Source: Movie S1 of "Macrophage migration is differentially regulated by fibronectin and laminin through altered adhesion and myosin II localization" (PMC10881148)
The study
The authors plate mouse bone marrow-derived macrophages on glass coated with different extracellular matrix proteins and compare cell shape, adhesion, migration and the cytoskeleton.

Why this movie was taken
It is part of the basic description of random migration, with no inhibitor added. Left panel: cells on 10 µg/ml fibronectin. Right panel: cells on 10 µg/ml laminin 111. The cells carry Ink4a/Arf deletions that let them persist in culture and an unrecombined conditional Arpc2 allele; the authors treat them as functionally wild-type. Images are grey relief contrast (transmitted light, 20x objective), with no fluorescent marker shown. The methods give one image every 10 min for at least 16 h, starting at least an hour after the cells are placed on the microscope; no clock is printed. Each panel has a scale bar, whose small label appears to read 50 µm.

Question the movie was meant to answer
How do the shape, protrusions and movement of macrophages compare on the two coatings over time?

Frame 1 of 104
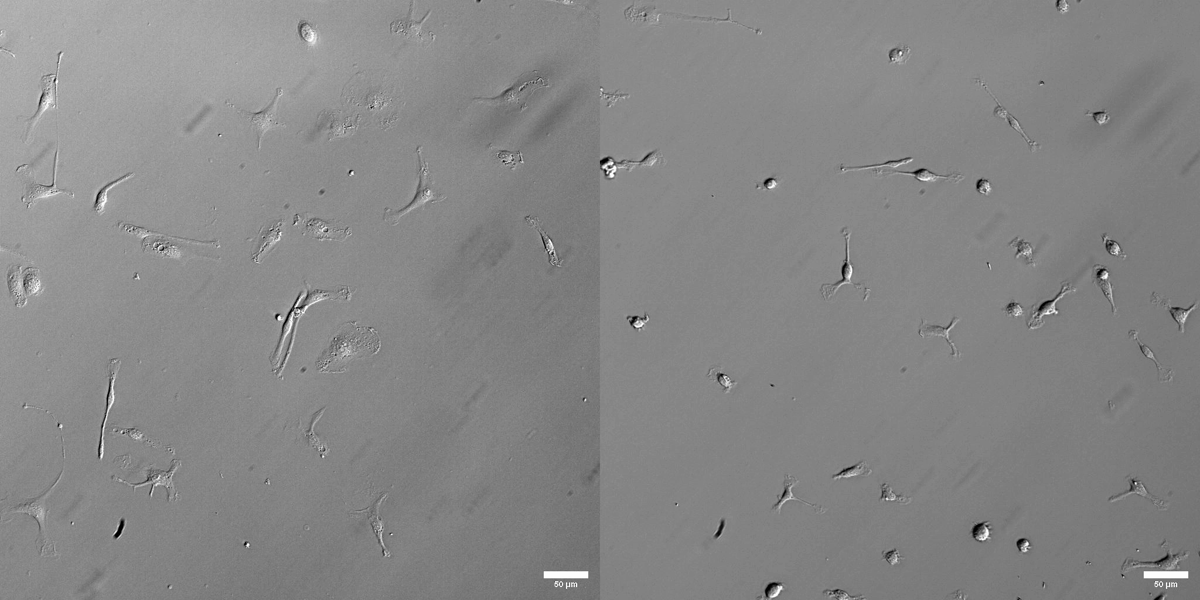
Bone marrow-derived macrophages crawl by gripping the coating through integrins, pushing out sheets of Arp2/3-branched actin and pulling the rear in with myosin II. Fibronectin and laminin 111 engage different integrins: in other work, mainly α5β1 and αv family members for fibronectin, and α6β1 for laminin. The coating could therefore change how firmly a cell holds and how its actin is organised. With no imposed gradient or inhibitor, any movement should be largely self-generated, so the experiment asks how each matrix shapes it.

The cells have already had time to attach, and the two populations differ. On fibronectin most macrophages are well spread; some are so thin that they give little relief contrast, with broad lamellae, while others are bipolar or star-shaped with long, narrow processes, probably trailing tails in some cases. On laminin many cells remain compact and round, their strong relief showing that they stand tall with little contact area. Others there do adhere and polarise, extending slender arms that end in small fans, likely local lamellipodia.

The round cells may be weakly adherent, late to spread, preparing to divide or dying; a single frame cannot separate these, nor show which processes are advancing or retracting.

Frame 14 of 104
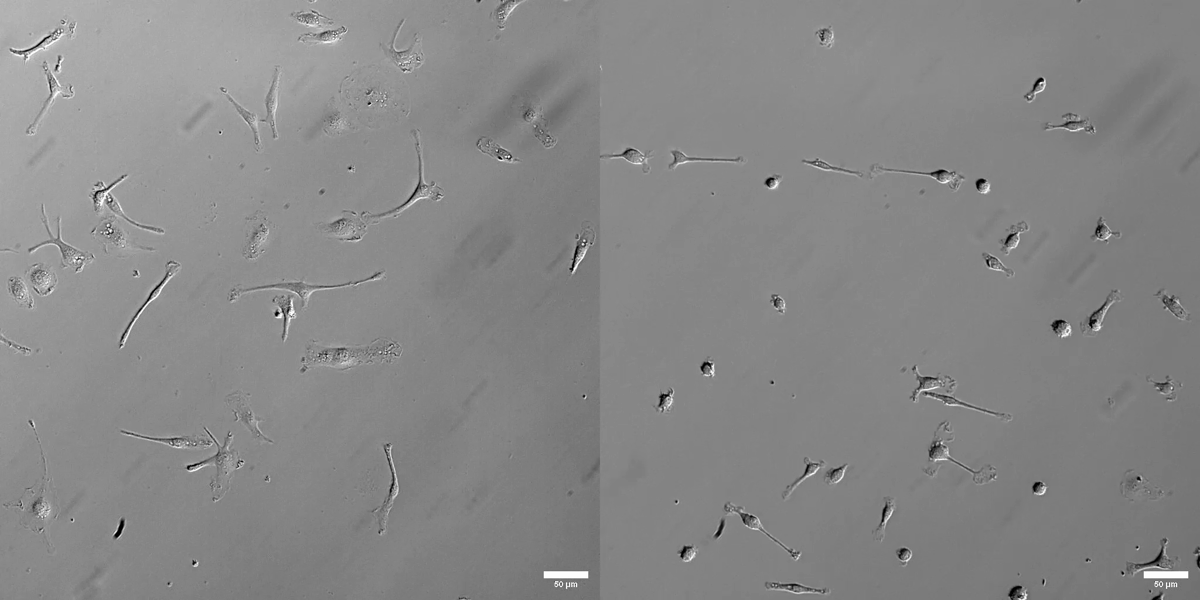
Macrophages on laminin are remodelling much faster than most of those on fibronectin, though not always travelling farther. One three-armed laminin cell stretches into a bipolar form, advances behind a small fan while trailing a long tail, pulls in to a compact body, then elongates again along a new axis. This fits repeated cycles of protrusion and myosin II contraction, probably with weaker or shorter-lived adhesions at the rear. Many compact laminin cells are therefore in a passing state, although two stay round and fixed, probably poorly attached.

On fibronectin, broad cells and long-armed cells mostly reshape near where they began, while one bipolar cell glides steadily about 140 µm in two hours, roughly its own length. Firmer, longer-lived adhesion could explain the reshaping in place, but adhesion strength is not measured here.

Two fibronectin cells also divide. One, already rounded at the start, becomes a sphere and then a pair. The other, star-shaped, draws in over about 20 minutes with its thin spikes still attached. Each pair re-flattens within 10 to 20 minutes. So some rounding reflects mitosis rather than failed attachment.

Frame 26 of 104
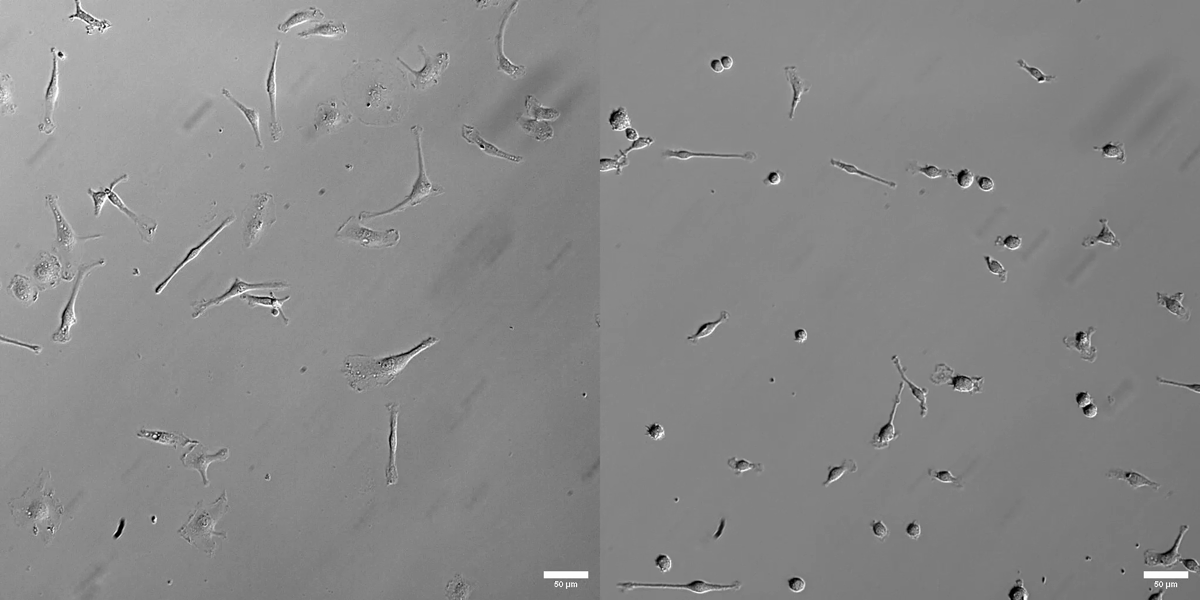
Macrophages on laminin repeatedly collapse and rebuild their protrusions while staying viable and motile. In the roughly two hours covered, one laminin cell draws in its fans and arm, becomes a rough-surfaced ball, then sends out several new fans, settles on two and moves off as one cell. That reversible rounding fits contraction outrunning adhesion, with lamellipodia then restarting from new sites.

Another laminin cell, spread with a fan at each end, becomes a smooth sphere and then a touching pair, most likely mitosis. On fibronectin a similar rounding gives a pair that re-flattens within about 40 minutes, whereas the laminin pair is still round after 20; one example each proves little.

Fibronectin cells also move: the bipolar cell glides on, and a long-armed cell shortens one arm while shifting the opposite way. Yet the very thin cell and a curved, long-tailed neighbour hold their positions, probably through more persistent adhesions. Two laminin cells remain round throughout, so weak attachment or inactivity stays likely for them.

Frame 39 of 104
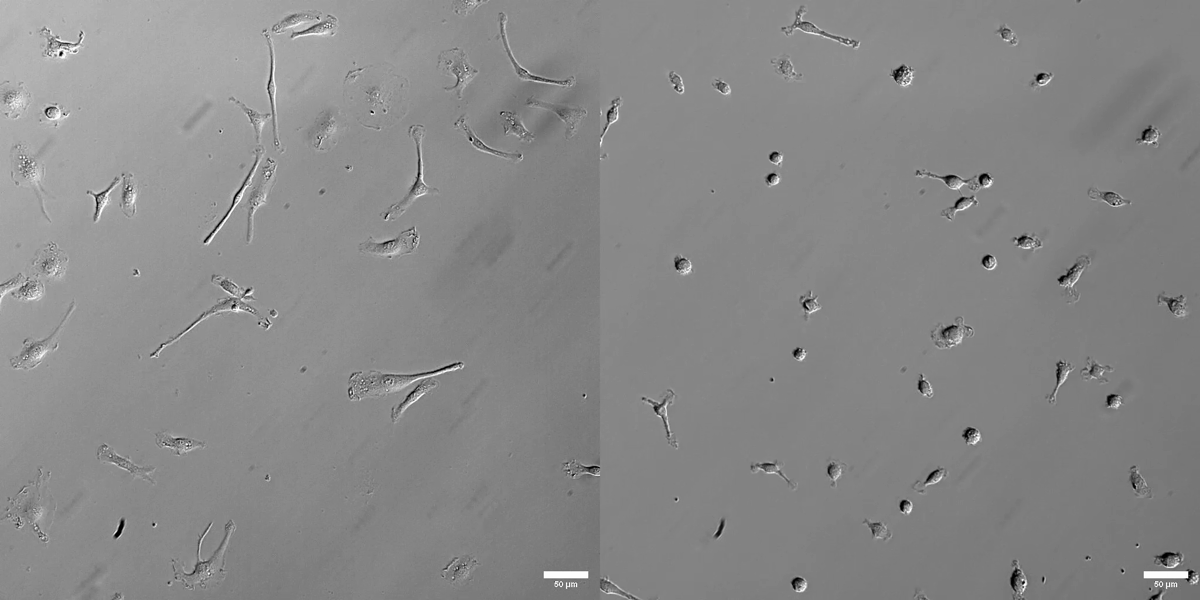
Macrophages on laminin keep cycling between a low-contact ball and a spread, polarised shape, and the ball is a pause between bouts of crawling. What appears to be one cell pulls in its tail, rounds up, opens a fan, extends several arms, resolves them into a long bipolar form, then balls up again about 100 µm away, all within about 100 minutes. The last collapse, from the long bipolar form to a ball, takes only about 10 minutes. Its neighbour swaps fans and axes just as often. Competing lamellipodia and contraction, with adhesions that last only briefly, would explain this. Two round cells still have not moved.

Fibronectin macrophages also remodel, but around lasting footholds. The broad cell draws in its long arm within about 20 minutes, widens, then rebuilds an arm along nearly the same axis. The very thin cell stays put, while the bipolar cell glides steadily on.

One round laminin pair seems to re-spread within about 40 minutes, whereas another takes around two hours, so the earlier hint of slower post-division spreading on laminin remains unsettled.

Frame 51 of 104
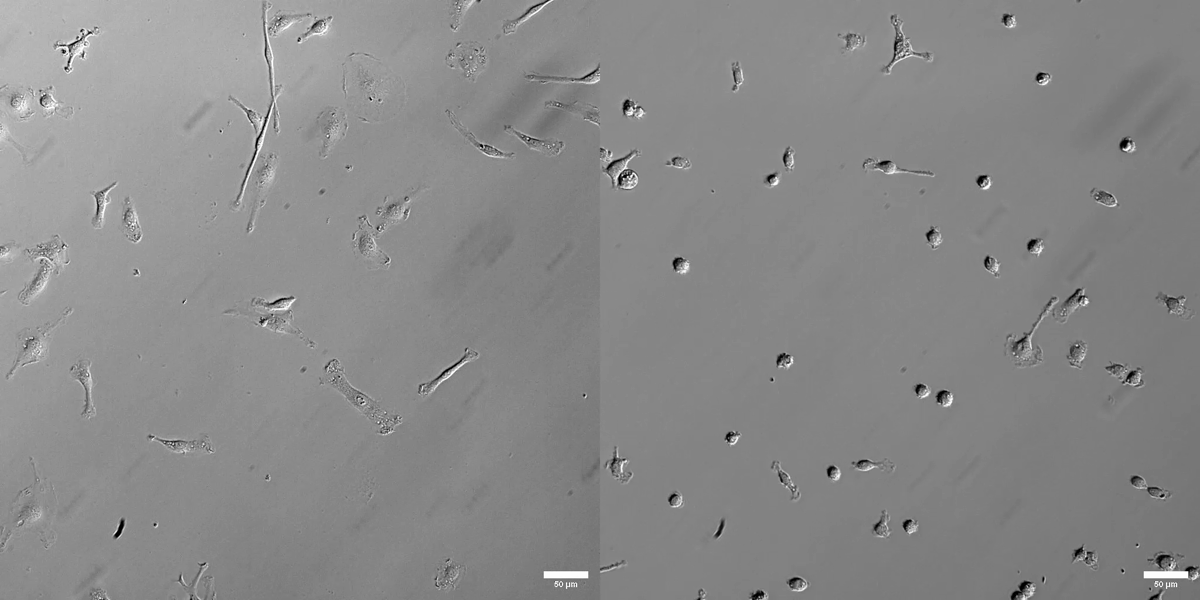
Macrophages on laminin move quickly but turn often, so distance crawled and distance gained separate. What appears to be one multi-fanned cell swaps lamellipodia repeatedly and changes heading, travelling at least 250 µm in just under two hours to end only about 90 µm away. Another commits: it pulls its tail off a round neighbour and moves off behind a single fan, probably because one lamellipodium has outcompeted the rest. That neighbour is not displaced, so it may be held down better than I suggested, though the force on it is unknown. Another compact cell starts to sprout small fans.

Fibronectin cells are slower but not locked to an axis, which qualifies my lasting-foothold picture. The broad cell withdraws its arm, then elongates roughly at right angles with little net displacement. A curved neighbour loses most of its long tail gradually over nearly two hours, consistent with slow rear release. The very thin cell still stays put.

One likely laminin division yields a pair, one of which elongates after about 50 minutes, between the earlier times. A second laminin cell also rounds and becomes a pair.

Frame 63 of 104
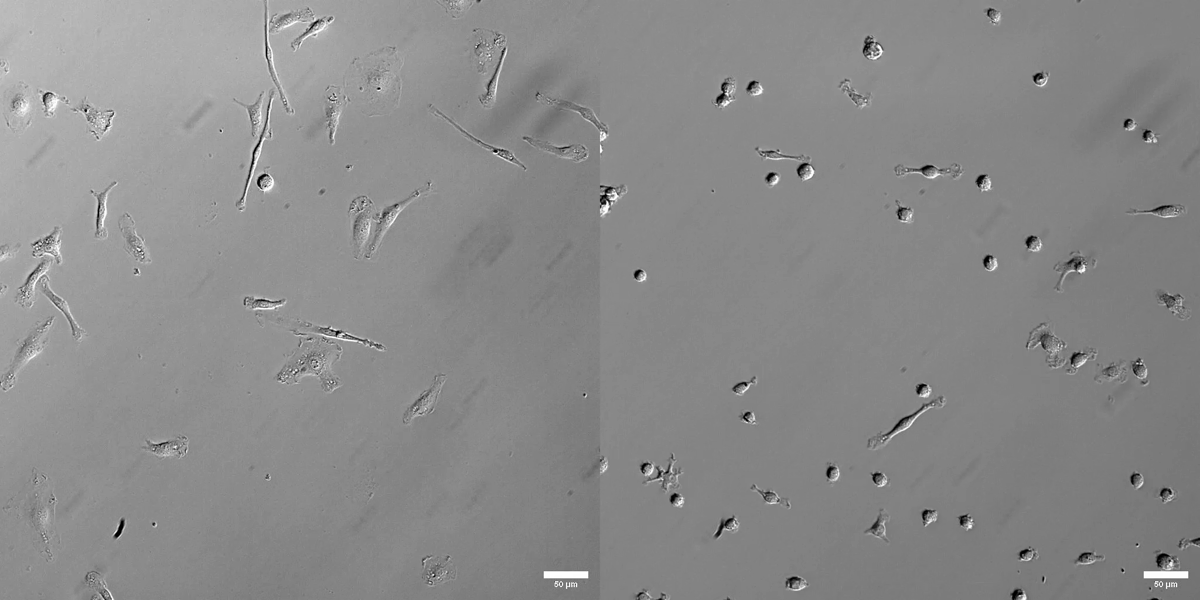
Compact macrophages on laminin can switch protrusion back on quickly, so the round state is often a poised one. Of two neighbouring round cells, one spreads into three fanned arms within 20 minutes, then passes through a tailed form and a compact form before stretching into a long bipolar shape. The other stays round and in place, which suggests the difference lies in cell state (actin activity or integrin engagement) more than in that patch of coating. Opposing fans can also stall each other: a broad laminin cell swaps lamellipodia repeatedly yet gains only about 40 µm. The star-shaped cell balls up within 20 minutes, re-extends opposing fans and a long arm within a little over an hour, then rounds again.

On fibronectin, the broad cell draws in its long arm over roughly 80 minutes while its body shifts about 65 µm the opposite way, so it does translocate, with slow rear release. The long bipolar cell, which had been gliding, stalls: one end snaps back about 65 µm within 10 minutes and then re-extends along the same axis, so its body gains almost nothing. A second bipolar cell reverses direction and shortens, while the very thin cell stays put. Beside the long cells, another becomes a smooth sphere, possibly entering mitosis, but no division is visible yet.

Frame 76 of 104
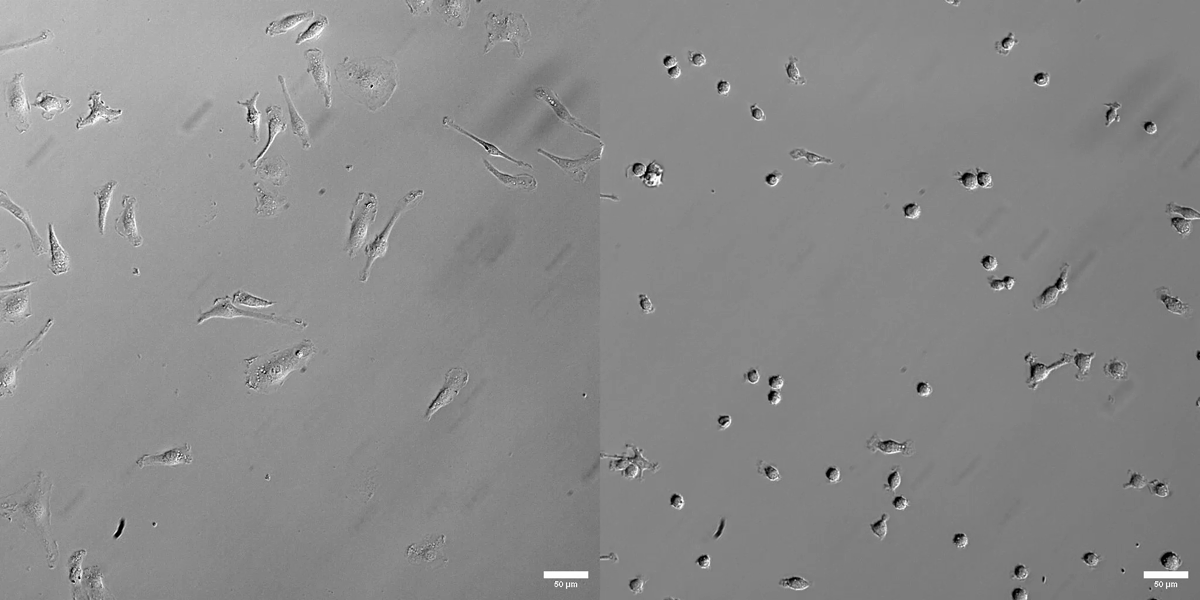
Macrophages on laminin are spending much of their protrusive effort on changing shape. The long bipolar cell balls up within 20 minutes, re-extends on another axis, balls up again and reopens two fans, gaining only about 30 µm in 130 minutes. A neighbour flattens into one broad sheet, then narrows to a body with a long arm 20 minutes later, so laminin does permit wide spreading but it does not last, probably because contraction quickly outpaces adhesion. Another two-fanned cell stays stretched for nearly two hours before collapsing, so instability varies between cells.

Rounded dividing laminin cells seem barely held. What appears to be one smooth sphere shifts about 105 µm between two images 10 minutes apart and reappears as a touching pair. The pair then drifts about 150 µm more in the next 70 minutes, still round and without visible lamellipodia, so it is probably carried passively.

On fibronectin, the smooth sphere is replaced by two flat cells, supporting mitosis. One bipolar cell moves roughly 100 µm in about 90 minutes, its tail trailing, so fibronectin cells are not uniformly slow. Another holds its very long tail for an hour, then shortens it within 30 minutes, suggesting that rear release can be abrupt. The very thin cell still stays put.

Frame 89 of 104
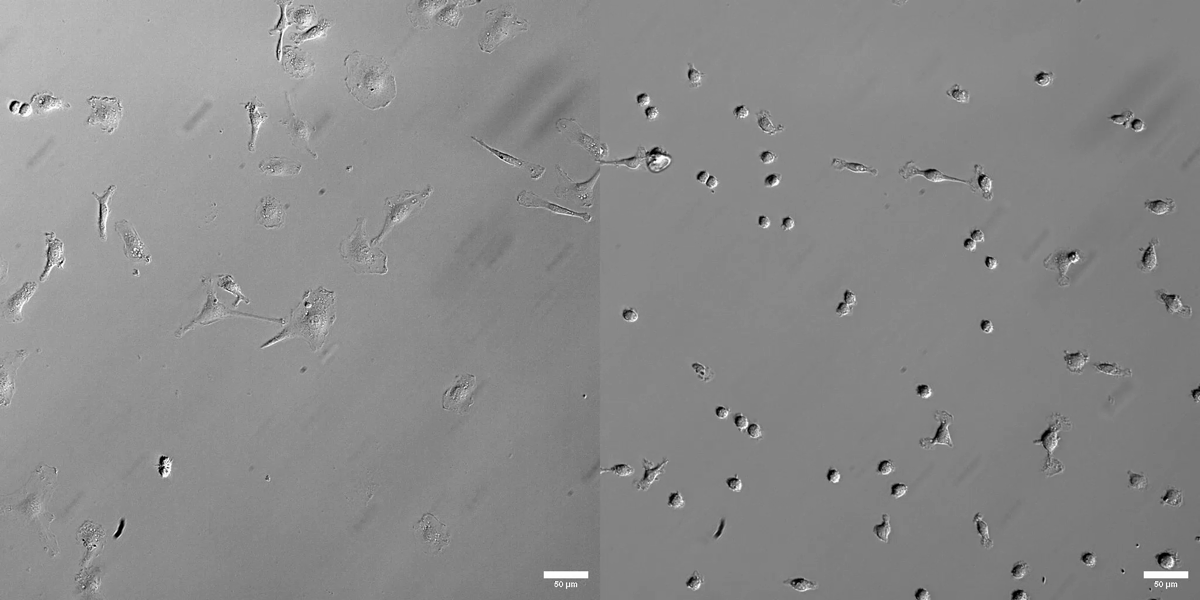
Macrophages on laminin show that long extension does not mean stable attachment. A two-fanned cell stretches to about 120 µm, becomes a ball at the site of one of its ends within about 10 minutes and has three fans 20 minutes after that, probably because opposing lamellipodia built tension that the other end's adhesions could not hold. Another cell pulls free of a neighbour, trails a long tail, retracts it within 20 minutes and gains roughly 90 µm. Yet a third stays tethered to a compact cell for about 90 minutes, so some rear or cell-cell contacts do persist.

Division adds to the round laminin population. One smooth sphere appears to shift about 100 µm within 10 minutes without visible protrusions, probably carried passively while loosely attached, then becomes a pair. Another pair separates but is still round after about 90 minutes.

On fibronectin, a small elongated cell shortens, flattens and rounds into a two-lobed body, possibly in cytokinesis, and a second cell rounds up and becomes a touching pair. The broad cell advances about 80 µm, while its neighbour keeps its long arm throughout and the very thin cell stays put.

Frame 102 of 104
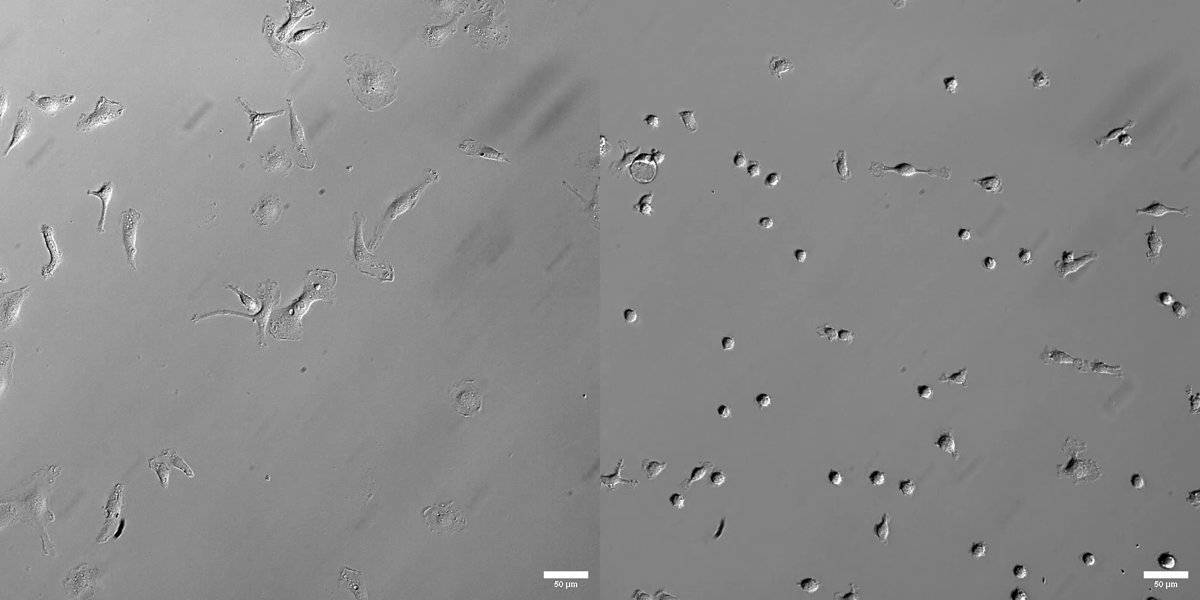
Division now gives the clearest contrast in re-adhesion. The two-lobed fibronectin body was indeed in cytokinesis: its daughters are already flattening about 20 minutes later and end as two fanned cells. The other fibronectin pair, still round at the start of this stretch, flattens about as fast. A spread laminin macrophage becomes a large smooth sphere within 20 minutes and then a pair, whose daughters remain mostly round 70 minutes later. This favours slower spreading on laminin, although earlier pairs varied.

Round laminin cells can still shift without visible lamellipodia. One appears to move roughly 95 µm within 20 minutes to meet an elongated cell, probably carried passively. A thin tether joins them later, then they part and the smaller sprouts fans, so it is still viable. The long-tethered cell also lets go, turning bipolar, while another keeps swapping sheet, tail and ball.

On fibronectin, the long-armed cell loses its arm within about 30 minutes as its body advances along the arm's line toward the broad cell, leaving a process trailing behind: its polarity has reversed. The very thin cell stays put.

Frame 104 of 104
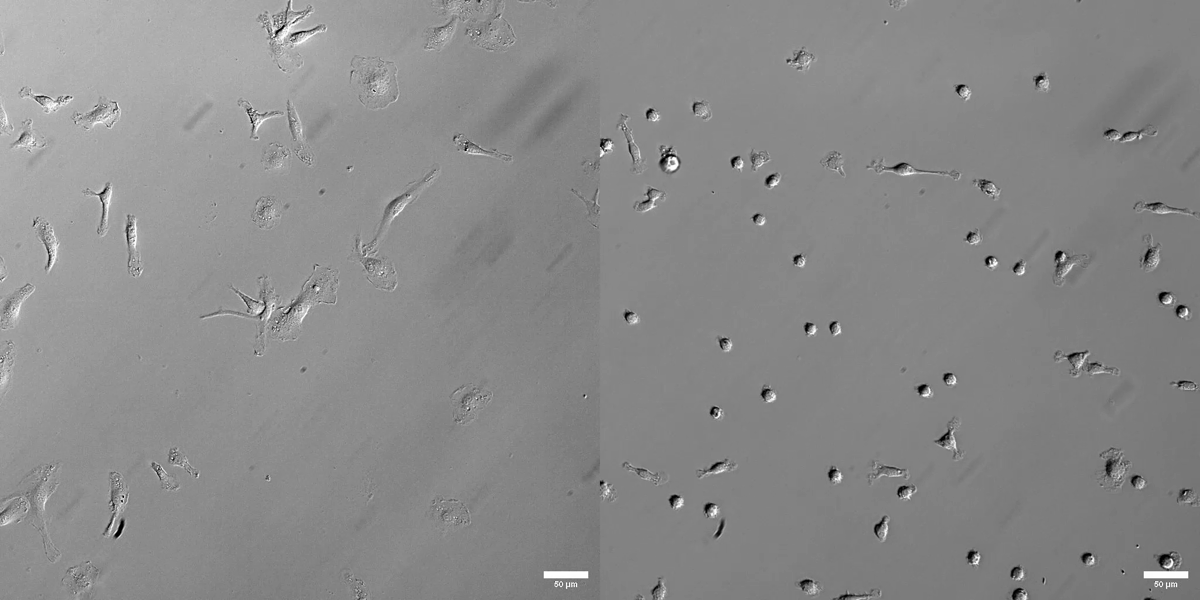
Macrophages on laminin are still switching in both directions at the end. Beside a round neighbour, one small fanned cell becomes compact within about 10 minutes, while elsewhere a round cell elongates and has a fan at each end within 20. Opposite changes on the same coating again point to cell state, probably the local balance of actin protrusion, adhesion and contraction. A broad laminin cell merges two lobes into one sheet and shifts roughly 45 µm toward a round neighbour, so wide spreading and fast movement can coexist.

Fibronectin macrophages remodel without rounding up. An elongated cell appears to draw its body into its leading fan and becomes a broad sheet, and two touching cells separate while both stay spread. The broad, thin cells mostly reshape in place.

Overall, fibronectin favours sustained spreading and laminin favours rapid cycling between compact and polarised forms. Differences in integrin adhesion could explain this, but the movie does not measure adhesion strength.

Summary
Macrophages crawl by coupling Arp2/3-driven protrusion and myosin contraction to integrin adhesion, and the coating changes that balance. At the start, most fibronectin cells were already spread or had long processes, whereas laminin cells mixed compact balls with slender, fan-tipped forms. Through about 4 h (frame 26) and 9.5 h (frame 63), laminin macrophages repeatedly extended, collapsed, often within 10 to 20 minutes, and re-extended on new axes. Brief adhesion under tension probably explains this. In other cells, α6β1 on laminin gives weaker adhesion and lower traction than α5β1 on fibronectin (PMC3391238). Fibronectin cells stayed spread, rounded mainly around division, and usually released tails over 30 minutes to two hours. Some glided steadily for hours before stalling, while broad ones mostly reshaped in place.

Divisions occurred on both coatings. Fibronectin daughters re-flattened within about 10 to 40 minutes. Laminin daughters took from about 40 minutes to over two hours, or were still round when last seen, and some rounded cells were apparently carried about 100 µm passively. By about 14 h (frame 89) and 16 h (frame 104), round cells had become numerous on laminin, while fibronectin cells remained spread and many were broader and less elongated than earlier.

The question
The movie answers clearly for shape, largely for protrusions and only partly for movement. Fibronectin macrophages are spread, with broad lamellae or long, lasting processes. Laminin macrophages are smaller in outline and often round, with short-lived fans and arms. Frames 1, 26, 63, 89 and 104 all show this contrast, which sharpens late. Among cells that could be followed automatically for an hour, non-round laminin cells changed elongation about twice as fast as fibronectin cells and their centres covered about 60 µm, yet they gained only about 20 µm; fibronectin cells covered about 30 µm and gained about 12 µm. Only a minority of fibronectin cells could be followed, and shape change inflates the paths, so these are rough. Some fibronectin cells match laminin cells, covering about 140 µm in two hours early on or 100 µm in 90 minutes (frames 63–76). Adhesion strength is not shown.

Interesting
1. Round macrophages accumulate on laminin, from about 9 per field in the first two hours to about 26 in the last two, partly through division. Slow integrin re-engagement after mitosis could explain this, as could loss of coating or declining viability. A companion field on 1 µg/ml laminin keeps few round cells, so scarce laminin alone is an unlikely cause, though fields differ. The accumulation is clear; its cause is uncertain. Test with lineage tracking, a viability dye, and α6β1 blocking or Mn²⁺ activation.

2. One very thin fibronectin cell holds its place for the whole movie while neighbours crawl, although its disc shrinks from nearly 90 µm to about 60 µm across and its edge becomes more distinct. It could be in a strongly adherent, weakly polarised state, perhaps podosome-rich or multinucleate. Its persistence is fairly certain; its nature is a guess. Test by staining nuclei, vinculin and F-actin after imaging.

3. Laminin cells switch in opposite directions on the same coating (frame 104), and stretched cells can snap into balls and reopen fans. A contractility-driven switch is possible, but in the companion movie with blebbistatin on laminin balls remain common and an elongated cell still collapses between successive images, whereas with blebbistatin plus the ROCK inhibitor Y-27632 most laminin cells stay extended. Myosin II inhibition alone therefore does not abolish rounding, and adhesion failure may matter as much. Confidence is high for the switching and low for the mechanism. Test by imaging actin, myosin and traction force through a collapse.

